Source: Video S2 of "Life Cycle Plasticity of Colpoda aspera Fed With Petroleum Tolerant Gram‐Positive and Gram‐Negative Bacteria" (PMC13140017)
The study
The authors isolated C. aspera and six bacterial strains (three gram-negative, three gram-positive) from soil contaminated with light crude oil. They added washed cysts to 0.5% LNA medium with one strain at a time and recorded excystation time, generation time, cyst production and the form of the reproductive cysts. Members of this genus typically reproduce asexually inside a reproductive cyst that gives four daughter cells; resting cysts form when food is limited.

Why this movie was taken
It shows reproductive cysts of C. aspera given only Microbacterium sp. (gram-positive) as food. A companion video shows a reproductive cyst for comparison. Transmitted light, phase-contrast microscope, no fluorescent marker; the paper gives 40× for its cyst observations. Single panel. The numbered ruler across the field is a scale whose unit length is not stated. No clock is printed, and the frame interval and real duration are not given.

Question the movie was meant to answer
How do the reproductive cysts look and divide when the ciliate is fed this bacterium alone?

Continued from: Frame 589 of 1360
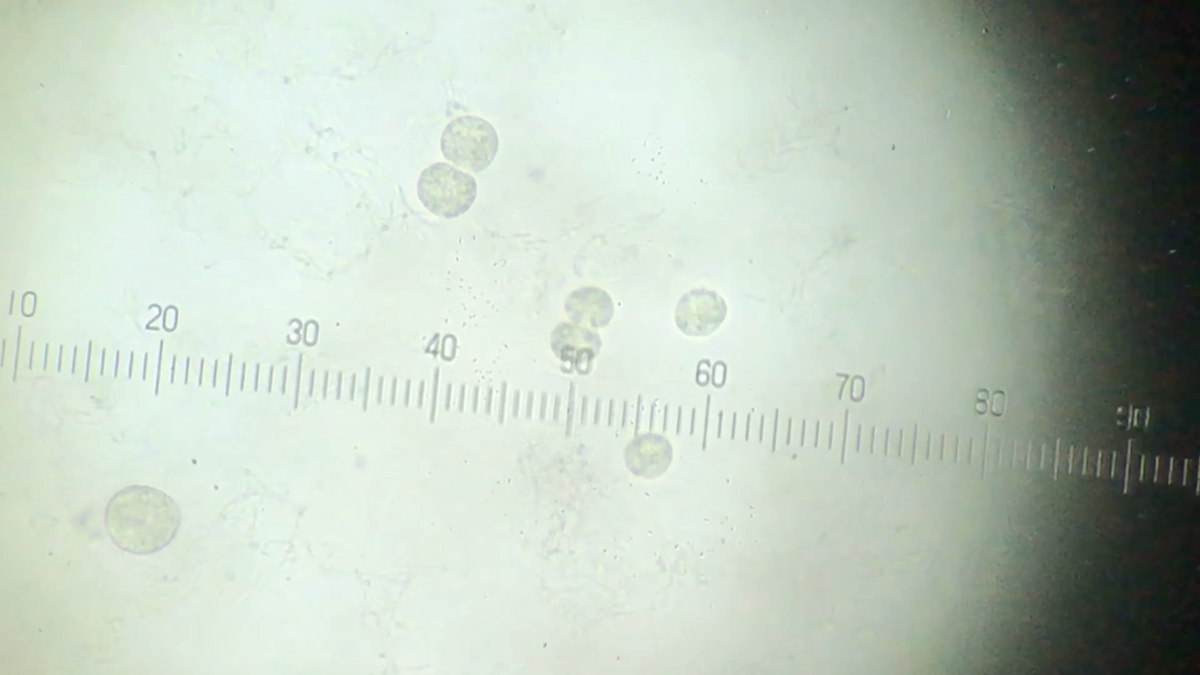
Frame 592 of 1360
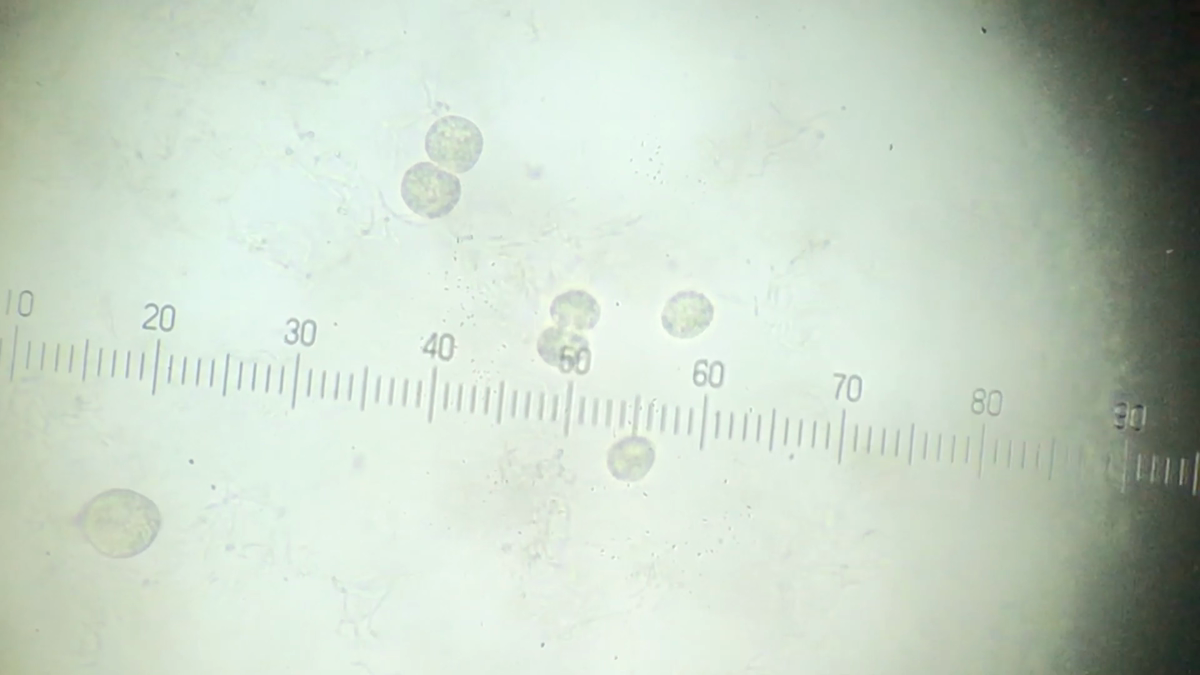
The ciliates remain rounded and at the same division stages, and three frames is too short for the changes here to be growth or cleavage. Both pairs keep their contact and spacing, and the large sphere and single cells show no furrow. All the cells jump the same way by a fraction of a diameter, as the stage or fluid would move them, not as independent swimmers.

The large sphere does revise one reading. With the focus shifted, its side nub joins the edge as a tapered point that continues the dark rim, so the gap I described at frame 589 was probably optical and no longer supports loose debris. Attached secreted material or a thin envelope lifted from the cell at that spot would fit, as would a small cortical protrusion or debris stuck to the surface. The granular cytoplasm keeps a rounded contour and does not clearly fill the point, which argues against budding. An envelope would suggest encystment, but none is traceable around the whole cell.

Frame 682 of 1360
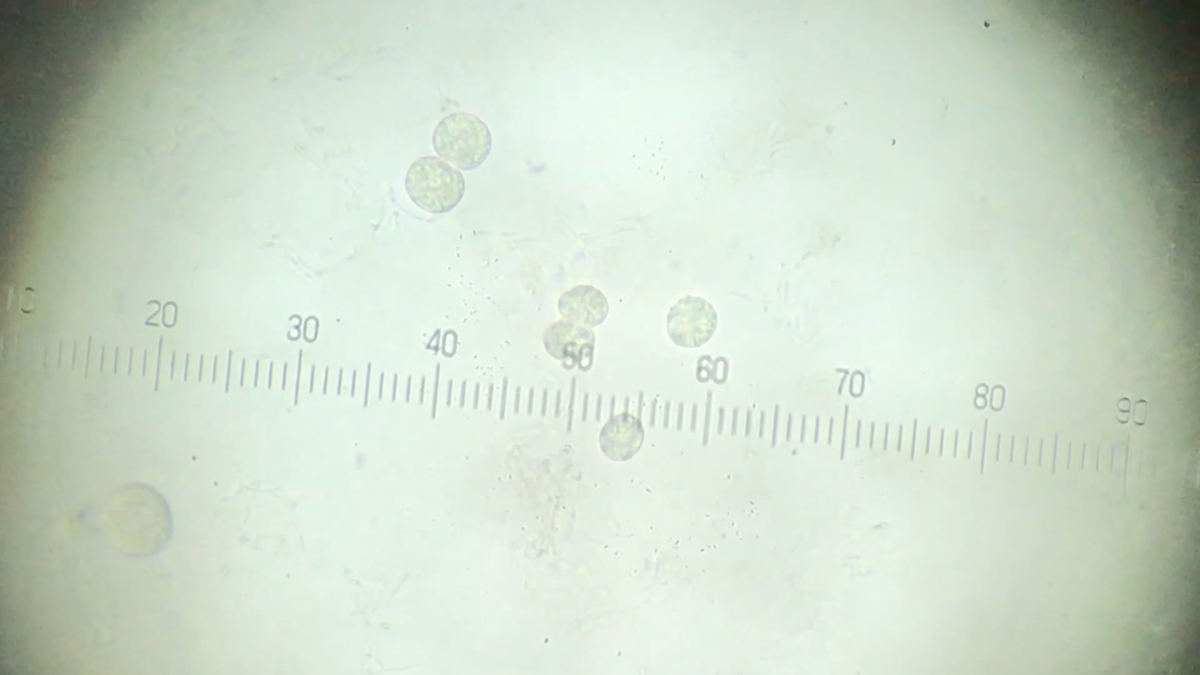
The large sphere turns by roughly 45° in this interval, while division stays paused: both pairs are still two cells at unchanged spacing, no single cell shows a furrow, and no daughter is released. Its narrower pole swings round and its granules swing with it, so the whole egg-shaped cell is rotating, probably by weak ciliary beating. The side nub does not travel with it. It stays beside the cell's granular edge, across a pale gap, which makes a cortical protrusion or firmly attached wall material unlikely and favours debris stuck to the slide or loosely tethered. A cell turning inside a thin, fixed envelope remains possible, but no complete wall can be traced.

The single cell on the far side of the smaller pair from the larger pair now reverses, creeping smoothly toward the smaller pair by nearly half its diameter and turning at first as it goes. The single cell beside the pair shifts about a quarter of its diameter in a different direction and looks rounder. Unattached cells driven weakly by their cilia would fit, though local drift could contribute. The smaller pair's slow swing has come nearly to a halt after turning by about 70° since the start, without its cells separating. The pairs' stable contact again favours adhesion.

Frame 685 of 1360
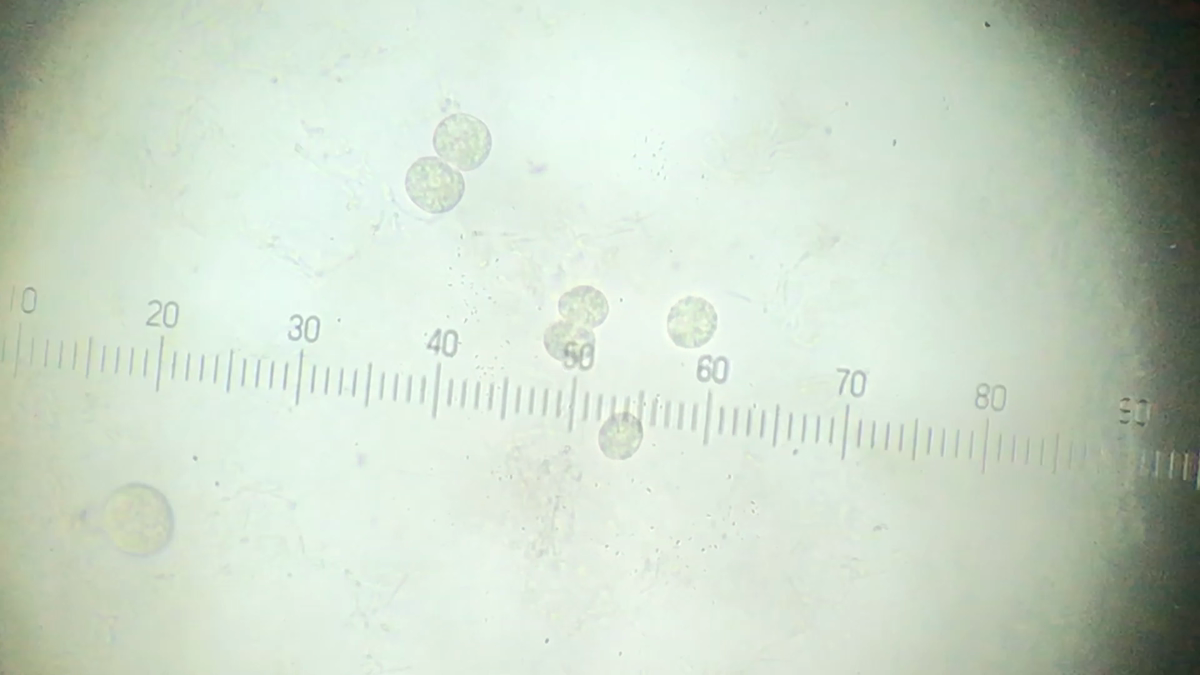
The ciliates did not visibly change over these three frames. Both pairs remain two cells in contact at the same spacing, and the small single cells and the large sphere keep their places and show no furrow. The creep of the two single cells does not show over so few frames, which fits a slow, smooth movement, whether weak ciliary turning or drift, rather than darting swims.

What differs is the lighting, whose dark border has moved inward. The slightly clearer granules and the sharper rim along one side of the large sphere go with that and are not evidence of wall formation. Its side nub still lies apart from the smooth cell edge across a pale gap, which fits the stuck or tethered debris suggested by the cell's turning beside it. The interval adds nothing on whether Microbacterium-fed cells complete a second division or share a cyst wall.

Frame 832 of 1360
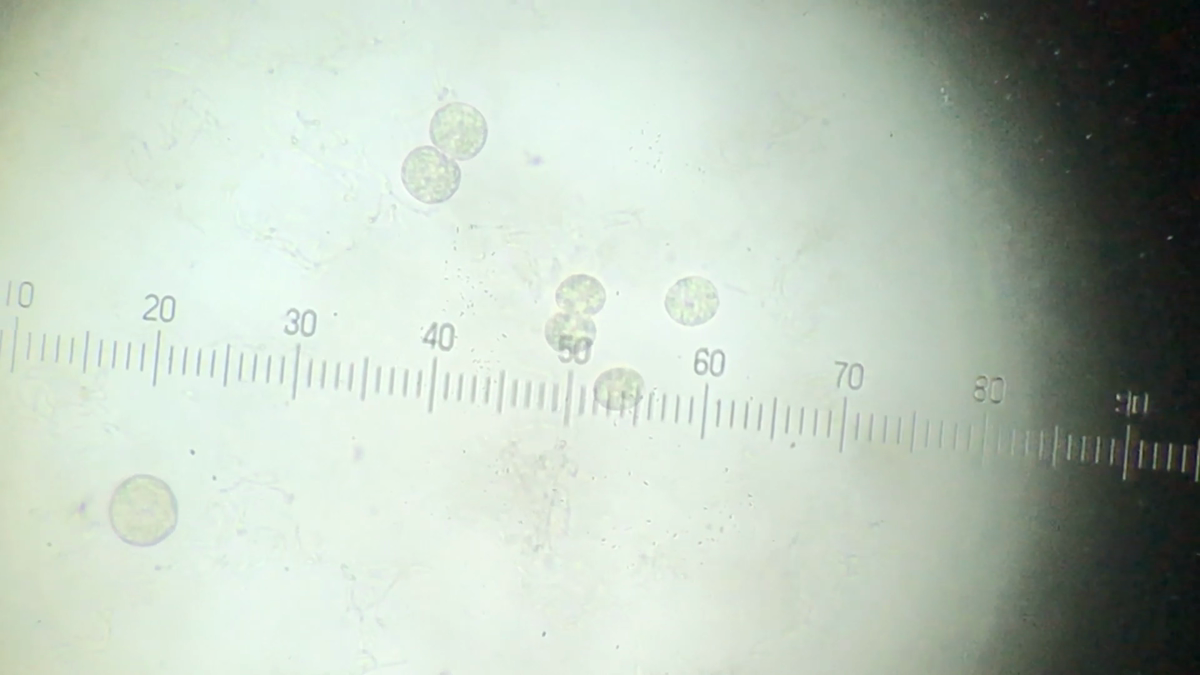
The small single cell on the far side of the smaller pair from the larger pair keeps creeping toward the smaller pair, while division remains paused in all the others. It covers about three-quarters of its diameter, steadily and without darting. Its outline goes from round to wide and oval, and its granules rearrange, as they would if a slightly flattened cell rolled as it travelled. Weak ciliary beating is plausible, but the other single cell also shifts about a quarter of a diameter the same way and widens, so local drift could carry both. Neither has a furrow.

Both pairs keep their spacing. In the smaller one, two rounded outlines now meet at a clear, straight boundary, which favours two complete sister cells over an unfinished cleavage. No common wall is visible.

The large sphere has a smooth dark rim, and the side patch lies outside it across a slightly wider gap. That favours loosely associated debris over a lifted envelope, although focus also sharpened.

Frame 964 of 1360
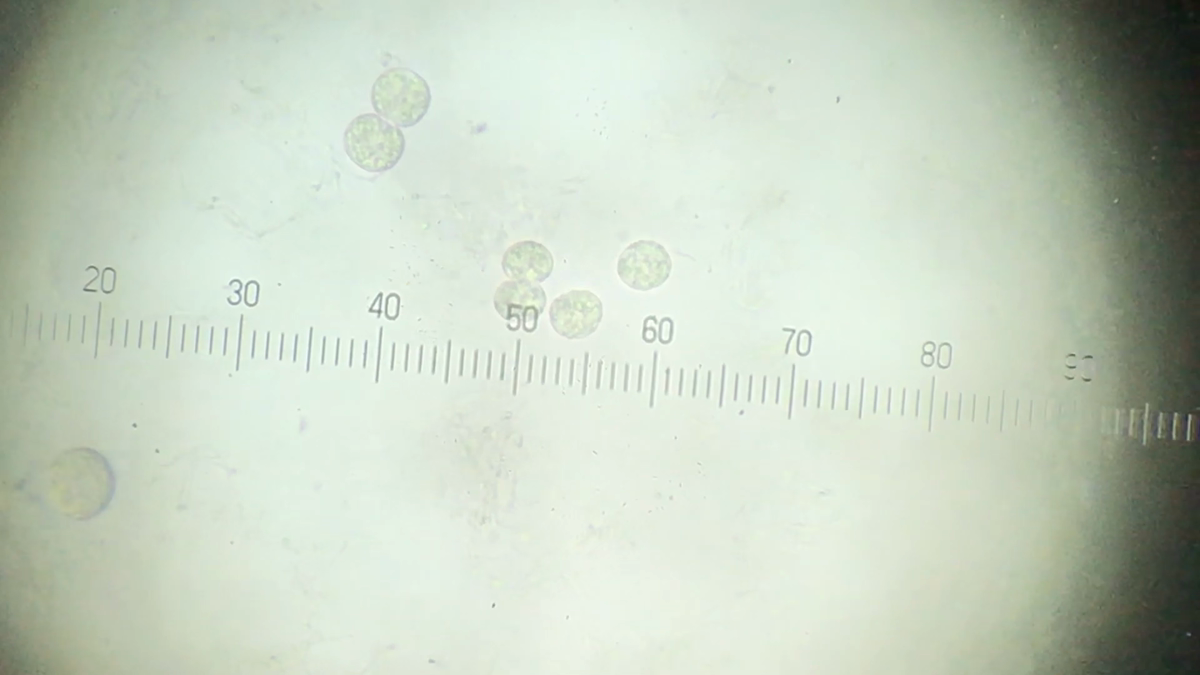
The small single cell on the far side of the smaller pair keeps travelling while the other ciliates stay paused. It covers about one diameter along the pair's flank, slows toward the end, and stops almost touching the lower cell. It stays oval, its long axis tilting, and its granules rearrange, as if it were rolling. The other single cell barely shifts relative to the pair this time, which weakens my suggestion at frame 832 that local drift carries both. Weak ciliary turning is now more likely, though a small current or rolling remains possible.

The three-cell cluster formed by approach, not cleavage. This also weakens my use of contact as evidence for siblings, because unattached cells can come together here; stable spacing over time is better evidence, and both pairs still show it.

No furrow, release or shared wall is visible. The large sphere is defocused, and its side patch again looks joined by a tapering shadow. Because the cell turned earlier without carrying the patch along, the apparent join is probably optical.

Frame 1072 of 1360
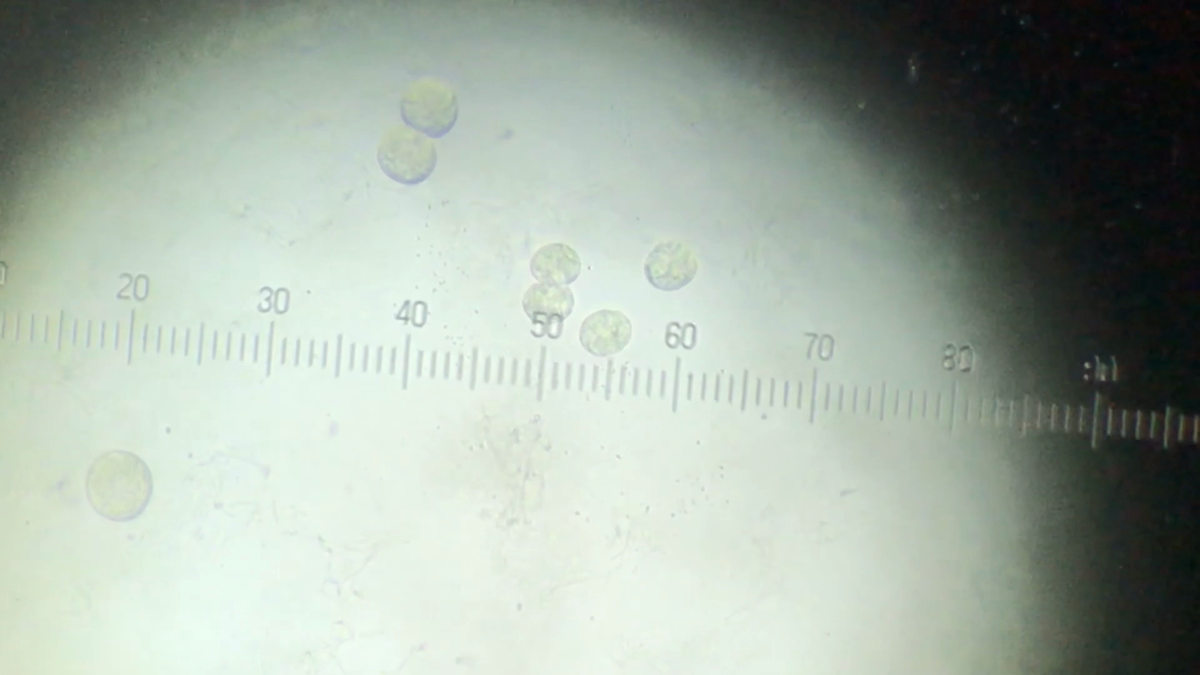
The wandering small cell does not stick to the smaller pair: having almost touched the lower cell, it turns back along much the path it came by and reopens a gap of about a quarter to a third of its diameter, while the pair and the other single cell keep their relative places. Weak ciliary turning would fit such a local, independent reversal, though a small current could still do it. Its failure to stay shows that mere proximity does not make these cells adhere, so the unbroken contact within each pair carries more weight as a sign of sisters left joined after cleavage, or held by a thin unseen layer.

Division remains paused, with no furrow and no released daughter. The large sphere is again smooth and round, and its tapered side shadow has shrunk to a faint, separate patch. This fits debris lying beside the cell better than a cortical outgrowth, but focus and oblique lighting changed too, and also sharpened the one-sided dark rims on the larger pair. No common cyst wall is visible.

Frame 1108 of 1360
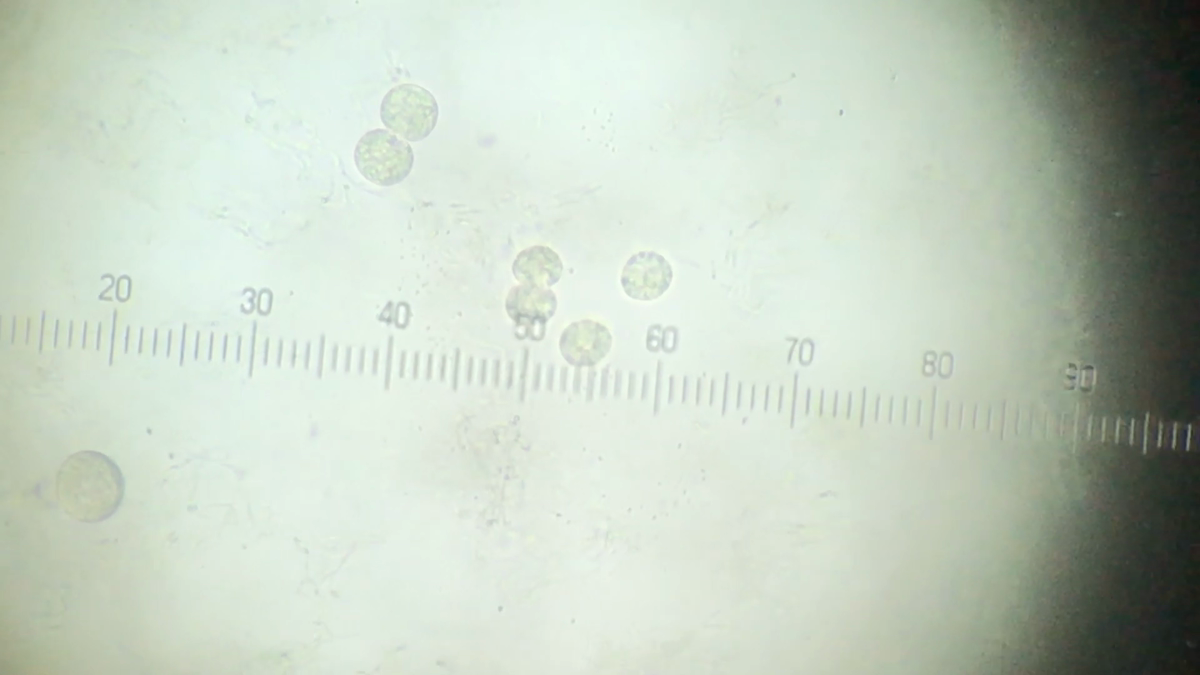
Both pairs remain as complete, touching cells while the two small single cells shift slowly, and no further division appears. Relative to the smaller pair, both singles move about a fifth to a quarter of a diameter in nearly the same direction. The wanderer widens its gap from the lower cell as the other single edges toward it. This shared movement brings local drift back as an explanation, although weak ciliary turning could still account for the longer solo excursion earlier.

Sharper focus shows the granular cytoplasm more clearly. Each cell of the larger pair has its own rounded outline and the two meet at a narrow contact, which fits finished cleavage with sisters still adhering. The pale fringe follows each cell separately and is probably optical, so it is not evidence of a common cyst wall. The coarse patches in the singles may be food vacuoles or reserves, but there is no sign of digestion.

The large sphere remains unfurrowed. Its tapered side shadow has returned, so the apparent shrinkage at frame 1072 was probably optical and does not favour loose material.

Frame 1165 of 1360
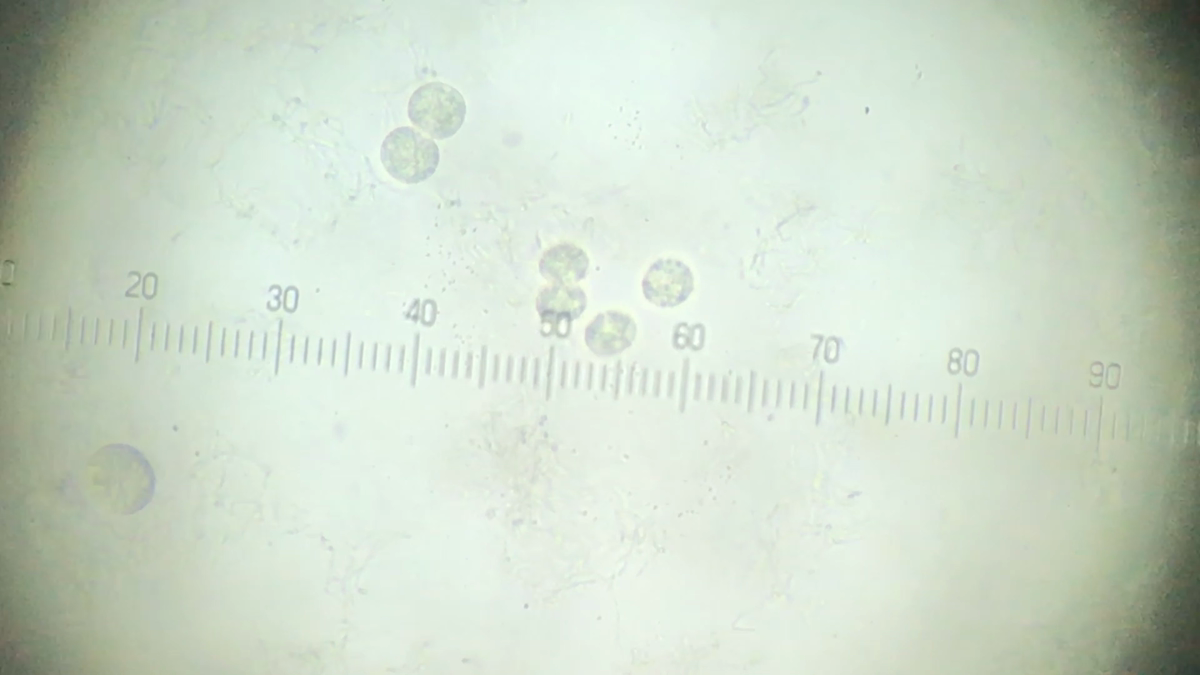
The two small single cells now converge while division stays paused in all the ciliates. The wanderer reverses course and moves back toward the smaller pair by about a sixth of its diameter, partly closing the gap it had opened. The other single moves about a fifth of a diameter in a roughly opposite direction, so the distance between their centres shrinks gradually, by about a third of a diameter. A steady current should carry neighbours the same way, so this weakens the shared drift I suggested at frame 1108 and favours weak ciliary turning, though local eddies or rolling could still contribute. The wanderer becomes a tilted oval with rearranged granules, as a rolling cell would, and has no furrow.

Both pairs keep their contact, with only a slight pivot in the smaller one, which again fits adhering sisters. No daughter is released and no common wall is resolved. The large sphere remains undivided; its darker one-sided rim is largely a lighting and focus effect.

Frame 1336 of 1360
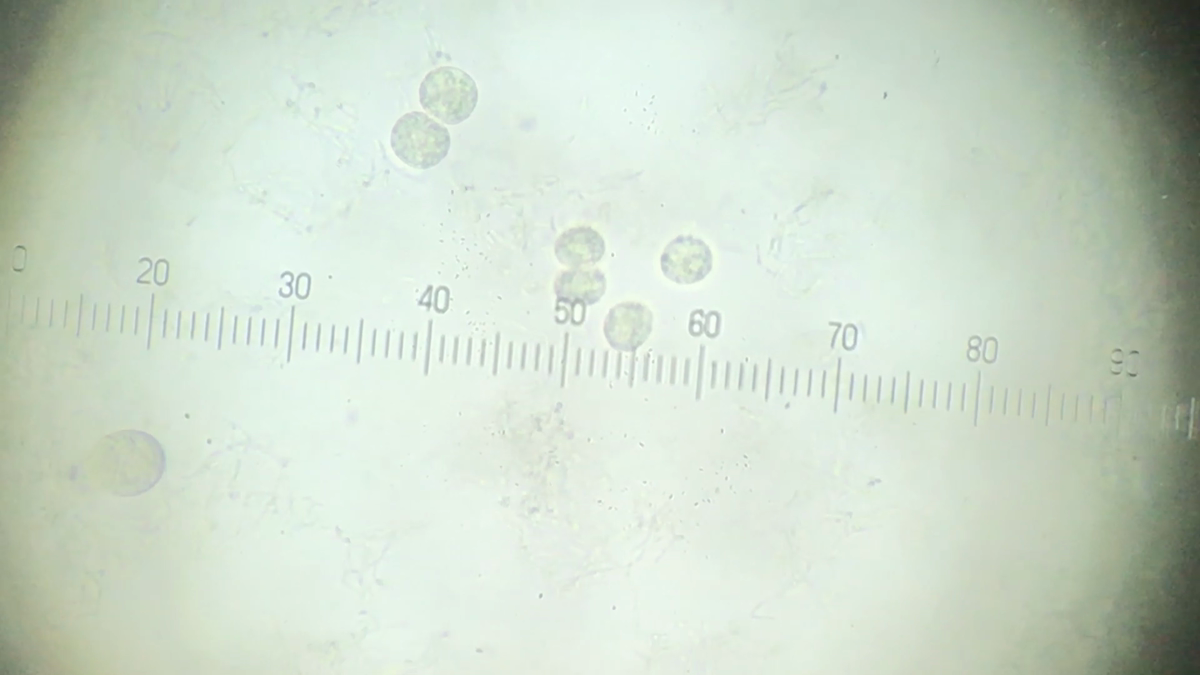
The ciliates are still paused in division, while the wanderer tumbles in place and then parts again from the other small single cell. Its granules rearrange repeatedly, and its outline passes from a tilted oval through nearly round and back to wide before ending slightly tall, as a flattened, bean-shaped cell rolling under weak ciliary beating would, though a local eddy could do the same. The two singles' spacing stays nearly constant at first, then widens smoothly late in the interval by about a quarter of a diameter. Most of this comes from the wanderer, which edges toward the smaller pair and then slides about a third of its diameter away. Such back-and-forth movement without sustained travel fits a cell that is alive but not swimming freely.

Both pairs keep their contact and spacing, which still favours sisters adhering after one division. The smaller pair swings slowly back the way it came, by a few degrees. The lower cell of the smaller pair looks flattened against its partner, but overlap could mimic this. The large sphere becomes slightly wide as its long axis swings round, probably by slow turning like that seen before frame 682, with no furrow to suggest cleavage. With no daughter released and no shared wall resolved, a complete four-cell reproductive cyst on Microbacterium has not been demonstrated here.

